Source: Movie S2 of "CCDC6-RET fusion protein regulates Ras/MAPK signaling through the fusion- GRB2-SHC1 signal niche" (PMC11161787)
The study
The authors ask whether CCDC6, pieces of it, and its cancer-linked fusion to the RET kinase domain undergo liquid-liquid phase separation, using purified proteins and tagged proteins in living cells, and how this relates to kinase signalling.

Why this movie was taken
It is one of a pair of time-lapses comparing full-length CCDC6 with CCDC6-Δ101aa, a version lacking the first 101 amino acids (the part that is joined to RET in the fusion). According to the caption and file order, this file is the Δ101aa version; no construct name is printed in the frames. HEK293T cells express the protein tagged with EGFP, so green shows where the tagged protein is. Single panel, green fluorescence only, no marker for nucleus or cell outline. 251 frames; the time interval is not stated and no clock is printed. Scale bar 10 µm.

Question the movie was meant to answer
How do the EGFP-labelled bodies behave over time, in position, shape, size and number, and what happens, if anything, when they come near one another?

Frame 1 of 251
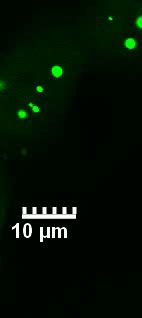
These HEK293T cells are making EGFP-tagged CCDC6, here probably the Δ101aa version, and have packed much of it into compact bodies while a faint remainder stays spread through the cell. CCDC6 is a coiled-coil protein, nuclear and cytosolic, linked in other work to the DNA damage response [PMC4558175]. In the cancer fusion, its first 101 residues are joined to the RET kinase domain. The coiled-coil stretch there has been reported as necessary for pairing and ligand-free activation [PMC4558175]; another study found it necessary for the fusion to form granules but not for RET to phosphorylate itself [PMC8127962]. The deletion removes that piece, so the movie asks how the rest of CCDC6 assembles alone. If many weak contacts hold it together as a liquid, bodies that meet should merge and round up; a gel or solid aggregate should stick and keep its outline.

At the start the protein is already condensed: the bodies are mostly round, from well under 1 µm to about 2 µm across, and far brighter than the dim haze around them. Roundness fits surface tension but does not prove fluidity. Several bodies cluster in one region of haze, probably one cell, and others lie in a second patch, perhaps a neighbour. Within the cluster, a tiny body lies against a larger one, touching or nearly so; whether they fuse is the first test. No nucleus can be made out here. In the companion movie, probably of full-length CCDC6, the bodies lie outside the dark nuclei, so the cytoplasm is my working guess.

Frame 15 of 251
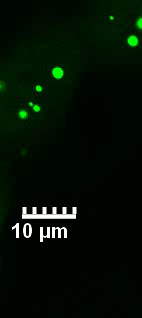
The bodies are moving independently within their cells, but none has fused yet. Their displacements differ in direction, so stage drift or movement of a whole cell cannot explain all of them. In the second patch, the large round body travels farthest, about 0.7 µm, and closes on the body cut off by the frame edge. The largest body in the main cluster shifts only about 0.4 µm, the opposite way. Jostling by the crowded, active cell interior could produce this, with flow or local cell movement adding to the steadier approach; the label cannot separate these.

The tiny body and its larger neighbour remain two objects, and a slight gap now seems to separate them. They were therefore probably close or barely touching rather than joined, so their failure to merge says little about fluidity. The bodies otherwise keep their number, size and roundness, with no detectable growth or dissolution. The approaching pair is now the better fusion test.

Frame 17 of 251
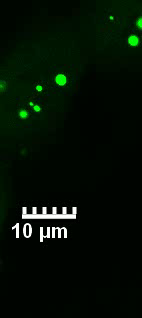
The largest body is now being carried through its cell while its neighbours stay almost still. It moves about 1.4 µm in two frames, in two nearly equal steps along the same line, after shifting only about 0.4 µm over the preceding fourteen. Simple thermal jostling should move small bodies more than large ones, yet the smaller bodies shift only about 0.1 µm, so an active local force is more likely. That could be cytoskeletal pushing, motor-driven transport, local flow or rearrangement of nearby organelles; two steps cannot tell these apart.

The body stays round and equally large as it travels, so it is not visibly stretched or losing protein. It moves past its nearest neighbour, about 4.4 µm away, rather than onto it, and somewhat closer to the lower cluster. The tiny body and its partner remain separate, and the pair in the second patch has hardly closed further, so there is still no fusion test.

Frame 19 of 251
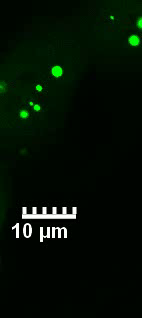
The largest body reverses course, moving about 1.7 µm back away from the lower cluster it had just approached. The force acting on it has therefore changed direction within a few frames. This weakens steady one-way flow or whole-cell movement as the explanation; fluctuating cytoplasmic flow, a shifting organelle or cytoskeletal pushing in alternating directions fits better. Transport by opposing motors is also possible, but nothing here shows a track. The trip slows from about 1.1 µm in the first step to 0.6 µm in the second, while its smaller neighbours move 0.2 µm or less. They may sit outside the disturbance, or be more tightly held by their surroundings.

The travelling body stays round and keeps its size, so it again moves as an intact unit. Its nearest neighbour remains about 4.5 µm away, the tiny body and its partner keep their spacing, and the second-patch pair closes no further, so nothing yet tests fusion.

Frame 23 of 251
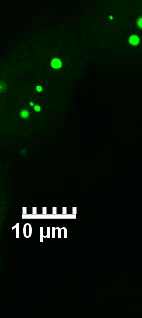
The largest body stalls and is then pushed onward in the direction of its reversal, so the force on it comes in bursts. It moves under 0.1 µm in the first step, about 0.4 µm in each of the next two and about 0.65 µm in the last. This total of about 1.4 µm adds to the earlier return and carries it well beyond where it stood before the first excursion, so it is not simply swinging about a fixed tether. Intermittent motor pulling, cytoskeletal pushing or a local burst of flow could all do this. Its neighbours shift only 0.1 to 0.2 µm, which keeps the drive local.

The body stays round and the same size, and its gap to its nearest neighbour widens from about 4.6 to 5.7 µm, making fusion there less likely for now. The tiny body and its partner keep their spacing, as does the second-patch pair.

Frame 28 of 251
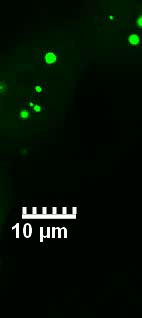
The largest body is still being driven through its cell in bursts, adding about 1.5 µm in the same general direction, away from the lower cluster. It covers about 0.65 µm and then 0.4 µm, halts for one step, and resumes at 0.2 to 0.3 µm per step. Its path bends before the pause, as if it were being steered around obstacles or pulled along a new line. Since its reversal it has travelled more than 4 µm without turning back, so the alternating push I favoured at frame 19 now looks less likely than a persistent but intermittent drive, such as motor-linked transport or local flow. No visible track distinguishes them.

It remains round with no lasting change in size, while its neighbours shift 0.2 µm or less. Its nearest neighbour is now about 6.2 µm away. The tiny body and its partner stay about 1.3 µm apart, centre to centre, and the second-patch pair has not closed, so fusion remains untested.

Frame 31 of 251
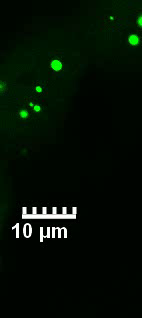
The largest body's drive has changed direction again: the body turns back toward the level of the lower cluster while veering sideways, toward the dimmer margin of its cell's haze. It speeds up as it turns, covering about 0.2 µm, then 0.5 µm, then 1.2 µm. The last step is one of its largest so far. This curved return weakens the persistent, one-directional drive I favoured at frame 28. A force that switches strength and direction fits better, perhaps a swirling local flow, moving organelles or motors changing tracks; no track or flow is visible to choose between them.

Its neighbours again move only about 0.1 µm, so whatever pushes it remains local. The body keeps its size and stays essentially round despite the fast step, so the force does not visibly deform it. Its gap to the nearest neighbour shrinks from 6.2 to about 5.5 µm, still far from contact. The tiny body and its partner, and the second-patch pair, stay separate.

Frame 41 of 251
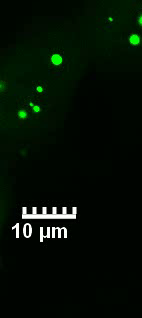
The largest body is pushed back away from the lower cluster and then nearly comes to rest, so the force that carried it has mostly died away. It covers about 0.7 µm by frame 33, undoing much of its last fast step. It then creeps only about 0.3 µm over the remaining eight frames, in shifts not much larger than those of its neighbours. The same body, at the same size, can therefore be driven or nearly still, which points to changing surroundings rather than a change in the body. Its drive may come from an organelle or motor that has disengaged, or from a local flow that has stopped; crowded cytoplasm or a loose attachment could now be holding it.

It remains round, and its nearest neighbour is again about 6.3 µm away. The tiny body stays about 1.3 µm from its partner, centre to centre, without merging, and the second-patch pair has not closed, so fusion remains untested.

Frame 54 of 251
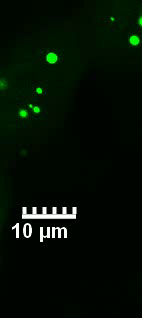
The largest body, nearly at rest at frame 41, is being nudged through its cell again, so whatever was holding it was not a rigid anchor. It hardly moves at first, drifts about 0.4 µm toward the lower cluster, partly retraces that, then shifts sideways in bursts separated by a pause, the last about 0.5 µm. The net result is only about 0.9 µm, away from the dim margin of its haze. This slower, hesitant path could be random jostling by active cytoplasm in a loosely confining space; motor transport is not excluded, but nothing here requires it.

The tiny body and its partner still sit about 1.3 µm apart, centre to centre, although both shift a little. Such steady spacing probably means they are held in the same patch of cytoplasm or loosely linked, and any contact is too fine to resolve. They do not merge. The other body in the lower cluster edges perhaps 0.2 µm closer to that partner. Sizes and number hold, so neither fusion nor dissolution is visible.

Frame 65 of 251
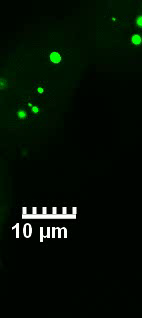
The largest body is kicked about 0.7 µm farther from its cell's dim margin in a single frame, then brought back and carried past where it started, so elastic recoil alone cannot explain the return. It waits one frame, recovers most of the displacement by the next, and then creeps on toward the margin, roughly 0.3 µm of it in the final two frames, to end about 0.65 µm beyond its starting point. Release from a loose cytoplasmic cage could begin such a return, but the overshoot calls for a further push or a cage that itself moves. The body looks slightly oval at times, no more so than at the start of the movie, so I do not read this as liquid deformation.

In the second patch, the large round body and the body cut off by the frame edge both shift and come modestly closer, still leaving a clear gap. In the lower cluster, the tiny body and its partner turn slightly while staying about 1.3 µm apart, which fits a shared surrounding or loose link. The third body moves away, undoing much of its earlier approach. Number and sizes hold, so fusion remains untested.

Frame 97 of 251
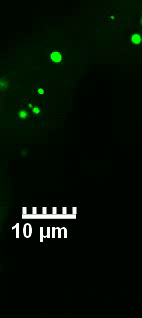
Every body is now loosely held in place, and the pair that looked most likely to meet in the second patch is instead coming apart. The body at the frame edge slides outward, mostly after frame 75, until only a faint sliver remains, while the large round body beside it hardly moves. The round body gains no visible size, so its neighbour probably left the view rather than merged, and that fusion test is lost.

The largest body swings about 0.5 µm away from its cell's margin and back within the first few frames, then jitters by no more than about 0.3 µm until a late shift of roughly 0.5 µm, ending close to where it began. After its earlier excursions, this supports loose caging in the cytoplasm with occasional pushes.

The tiny body and its partner open slightly, from about 1.3 to about 1.4 µm centre to centre, with a clearer gap, which weakens the idea of a tight link. The tiny body has dimmed by roughly a quarter since the start, and the dispersed haze has faded by a similar fraction, so bleaching is the likeliest cause and no protein loss need be inferred. The remaining bodies keep their sizes and roundness.

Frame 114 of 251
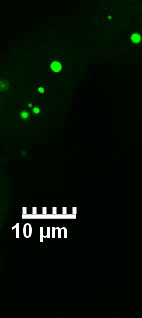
The largest body breaks out of the confinement I inferred at frame 97 and is driven toward the lower cluster, so that hold was temporary. It only jitters until about frame 108, moves roughly 0.5 µm by frame 111, then about 1.6 µm in the next three frames. Its neighbours shift only slightly, which again points to a local active push or pull, perhaps from a motor, a moving organelle or a burst of flow. It stays round and the same size, and its nearest neighbour is now about 5.2 µm away instead of 6.9, still far from contact.

In the lower cluster, the third body creeps about 0.3 µm closer to the tiny body's partner, a slow, steady drift that leaves a clear gap. The tiny body remains dim and separate. In the second patch the edge body is now out of view, and the round body beside it has not grown, which supports departure over fusion. Fusion remains untested.

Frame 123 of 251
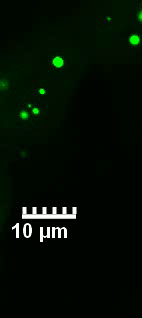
The largest body is pulled or pushed back away from the lower cluster, undoing a good part of its last excursion, so the force on it has reversed again. Most of the return, roughly 0.8 µm, falls within two frames after frame 115. The body then almost stalls. Recoil from elastic cytoplasm or a fresh active push would both fit. It stays round and equally large, and its nearest neighbour creeps 0.3 to 0.4 µm the other way, reopening their separation from about 5.1 to 6.2 µm.

In the second patch, a bright body slides in at the frame edge, probably the one that left earlier; if so, that confirms departure rather than fusion. It remains about 4.5 µm from the large round body. That body and the small one nearby shift together by 0.3 to 0.4 µm, suggesting a shared movement of their cell or cytoplasm. The lower cluster keeps its spacing, so fusion is still untested.

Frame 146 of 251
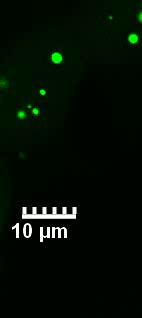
The largest body mostly rattles inside its local surroundings, then receives a fresh push away from the lower cluster, so confinement and brief driving still alternate. It shifts about 0.4 µm by frame 131, partly retraces that and wanders about 0.2 µm sideways, then moves roughly 0.55 µm after frame 142. It stays round and equally large, and the gap to its nearest neighbour widens from about 6.2 to 6.9 µm.

In the lower cluster the third body creeps about 0.5 µm away from the tiny body's partner, mostly after frame 131. This slow retreat reverses its drift at frame 114, suggesting random wandering through crowded cytoplasm and no visible attraction between bodies. The tiny body and its partner stay about 1.5 µm apart.

In the second patch the large round body and the small one now move partly toward each other, which weakens the shared movement I suggested at frame 123. They remain almost 6 µm apart. Fusion is still untested.

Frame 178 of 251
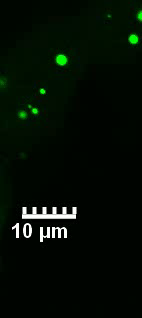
The largest body is again moved in bursts that change direction, so its surroundings still hold it only loosely. It slips about 0.4 µm toward the lower cluster, goes back about 0.7 µm by frame 157, then slows. After frame 167 it moves just over 1 µm toward the cluster and sideways toward the second patch. It stays round and equally large, and its nearest neighbour remains almost 7 µm away.

In the lower cluster, the tiny body and its partner drift back from about 1.5 to 1.3 µm apart, undoing their earlier opening. The third body comes about 0.3 µm closer by frame 157, then goes no further. Such reversible spacing suggests loose caging, with no sign of bodies capturing one another. The third body looks broader and dimmer, probably because it has moved in depth and out of focus, not because it has swollen.

In the second patch, the large round body separates slightly from both neighbours. Fusion remains untested.

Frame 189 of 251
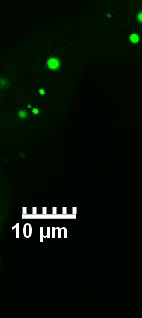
The largest body is driven toward the lower cluster and away from the second patch in two discrete bursts, so its movement still looks like intermittent active forcing. It first wanders about 0.5 µm the opposite way, then moves roughly 0.8 µm between frames 183 and 185, pauses, and moves about 0.9 µm more after frame 187 along nearly the same line. Two similar jumps separated by a stop could come from a motor engaging, releasing and re-engaging, or from repeated nudges by a moving organelle; simple recoil fits less well, because the second jump extends the first.

The body stays round. Its outline becomes slightly broader and softer as it moves, probably because it also shifts in depth, so this is not evidence of growth. The gap to its nearest neighbour falls from about 6.9 to 5.7 µm, still far from contact. The lower cluster barely moves, with the tiny body and its partner still distinct, and the second-patch pair draws only slightly closer. Fusion remains untested.

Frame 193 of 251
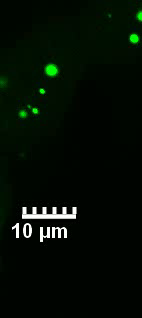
The largest body is still being forced toward its nearest neighbour, covering about 1.3 µm in the direction of its last two bursts. It moves roughly 0.45 µm, stalls with a very slight backward shift, then accelerates through steps of about 0.3 and 0.7 µm. Repeated pushes along a similar line favour a drive that engages intermittently, such as motors or a moving organelle, over elastic recoil, though no track is visible.

The neighbour shifts only about 0.1 µm and does not move to meet it, so nothing suggests mutual attraction. Their centres are now about 4.2 µm apart, slightly closer than at frame 17, but more than 2 µm of cytoplasm still separates their edges. The large body stays round with little size change.

The third body in the lower cluster looks a little sharper and brighter, which supports defocus over swelling. The tiny body and its partner remain distinct, and the second-patch pair separates by perhaps 0.3 µm. Fusion is still untested.

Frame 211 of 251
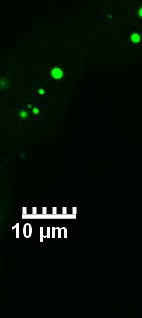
The largest body edges a little closer to its nearest neighbour, rebounds, and is then carried past it, so the recent run of pushes has turned aside rather than brought the two together. It moves another 0.4 µm by frame 194, bringing their centres to about 4.0 µm, and gives this back by frame 196. It then creeps sideways toward the second patch, and between frames 199 and 205 covers roughly 0.9 µm toward the level of the lower cluster and still sideways. After that it recoils about 0.5 µm and returns by nearly as much. This back-and-forth looks like loose caging again, though alternating pushes remain possible. Once it has rebounded, its centre stays about 4.2 to 4.7 µm from the neighbour's, so passing nearby produces no visible capture.

The body stays round, and its outline becomes crisper and slightly smaller. This supports the depth shift I suspected at frame 189, and gives no reason to infer protein loss.

The lower cluster holds its spacing, with the tiny body still distinct. In the second patch, the edge body moves outward, separating from the large round one by about 0.5 µm. Fusion remains untested.

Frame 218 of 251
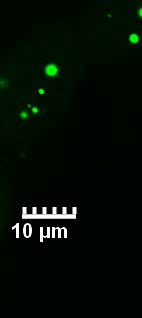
The largest body drifts to its closest approach yet to its nearest neighbour, then is pushed or pulled away before they can touch. Through frame 217 it moves about 0.8 µm, mostly sideways back from the second patch, and their centres close from about 4.4 to 3.6 µm. In the next frame it jumps roughly 0.9 µm away from the lower cluster, reopening the separation to about 4.3 µm. A slow drift followed by a sudden jump fits loose caging broken by a brief active force, or release of stored elastic strain. The neighbour barely shifts, so nothing suggests that it attracts or repels the larger body; about 2 µm still separated their edges at closest approach.

The travelling body stays round, and its softer edge is probably defocus again. In the lower cluster, the tiny body and its partner remain distinct. The large round body in the second patch moves about 0.3 µm without meeting the edge body. Fusion is still untested.

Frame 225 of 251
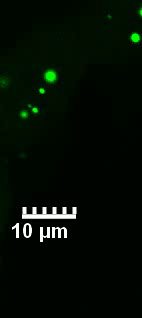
The largest body is driven back toward its nearest neighbour, reversing the jump away at frame 218 and bringing the two closer than at any earlier time, though still not into contact. It first drifts about 0.35 µm further away by frame 220, turns, then covers roughly 0.9 µm between frames 221 and 223 before slowing to 0.1 to 0.2 µm per frame. This quick return followed by slowing fits elastic recoil of a loose cytoplasmic cage, but a fresh push from a motor or organelle would look similar.

Their centres close from about 4.3 to 3.2 µm, leaving roughly 1.4 µm between edges. The neighbour shifts only about 0.1 µm, and neither body stretches toward the other, so the approach again looks like one-sided transport rather than attraction. Both keep their size.

The tiny body and its partner stay distinct. In the second patch, the large round body shifts about 0.3 µm toward the frame edge without meeting the edge body. Fusion remains untested.

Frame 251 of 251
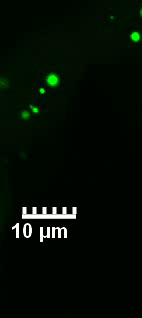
The tiny body and its partner draw together again, but whether they touch cannot be told, because the only sign comes in the very last frame. They open to about 1.4 µm, centre to centre, by frame 228, then spend most of the last ten frames at 1.1 to 1.2 µm, about as close as at the start of the movie, when they afterwards separated. In frame 251 alone the spacing falls to about 0.9 µm and the dip between their signals almost vanishes, giving a lopsided shape. This could be early fusion, adhesion or momentary overlap.

The largest body creeps about 0.8 µm without the earlier jumps. Its centre reaches about 2.6 µm from its neighbour's near frame 238, the closest yet, and then lingers at 2.7 to 2.9 µm, leaving roughly 1 µm between edges. Its edge is soft while the neighbour's is crisp, so they probably lie at different depths and the real gap is larger. The third body dims and broadens, which again suggests defocus.

Over the whole movie, the bodies keep their roundness and apparent identity while being caged and intermittently pushed, with no completed fusion, fission or dissolution. The dispersed haze fades by almost half, and several smaller bodies look dimmer or slightly smaller, probably in large part from bleaching. Their roundness is compatible with liquid droplets, but persistence without resolved collisions cannot distinguish liquid from gel or solid.

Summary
HEK293T cells hold EGFP-tagged CCDC6, probably the Δ101aa version, in compact round bodies amid a faint dispersed pool. The bodies already exist at frame 1, so the movie shows their maintenance, not their formation. If the construct is Δ101aa, the first 101 residues are not essential for assembly, at least at this expression level; untagged full-length CCDC6 made by the cells might still help.

The cell interior mostly confines the bodies and sharply moves only one. The largest jumps about 1.4 µm over frames 15–17, reverses by frame 19, travels more than 4 µm by frame 28, then nearly stops by frame 41. Further bursts come at frames 111–114, 183–193 and 217–223, while its neighbours barely shift. Local active forces probably cause this, but no cytoskeleton or organelle is labelled. One body leaves the view by frame 114, and probably the same one returns by frame 123. The largest body comes nearest its neighbour around frame 238 and stays close without touching; a tiny body and its partner may meet, in frame 251 only.

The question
Partly answered. The bodies change position irregularly and stay essentially round, and their number changes only by passage across the frame edge. The dispersed pool fades by almost half, and several bodies dim or look 15–25% narrower, while the largest keeps its width. Bleaching and depth changes probably explain much of this, but saturated signal hides any real protein loss. Near approaches produce no visible attraction, stretching or capture: the largest body and its neighbour linger at about 2.6–2.9 µm between centres, but differ in sharpness and so probably lie at different depths. The tiny body and its partner lie close at frame 1, separate slightly by frame 97, and overlap in frame 251, where the movie ends. No completed fusion or fission is seen. In the companion movie, probably of full-length CCDC6, bodies do touch and appear to merge into one outline, so such events can be recognised in recordings like these. Without a resolved collision or time interval, this movie cannot distinguish liquid from gel or solid, nor show that these bodies cannot fuse.

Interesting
First, the largest body moves far more than the others: typically about 0.8 µm in 20 frames, against 0.1–0.3 µm. Size is not the reason, because the large round body in the second patch, nearly as wide, moves as little as the small ones. The largest may touch motors or moving organelles, or lie in a more active region. In other cells, viral inclusion bodies about 2 µm wide sit in partly actin-built traps that themselves move [PMC10939199]. I am confident in the difference, but not its cause. Label microtubules, actin and organelles, then depolymerise each filament system or deplete ATP.

Second, the tiny body and its partner stay about 1.1–1.5 µm apart, centre to centre, until the last frame. A shared cage or loose tether could hold them; confidence is low for a tether. Fast three-dimensional tracking could test correlated motion, and optical tweezers could force contact and time any fusion.

Third, small bodies persist beside large ones. Slow protein exchange or a gel-like state could explain this, as could a short recording. The smaller bodies' slight narrowing could be the start of coarsening, but bleaching is simpler, so confidence is low. Calibrated, unsaturated, longer imaging with photobleaching recovery would measure exchange and growth.

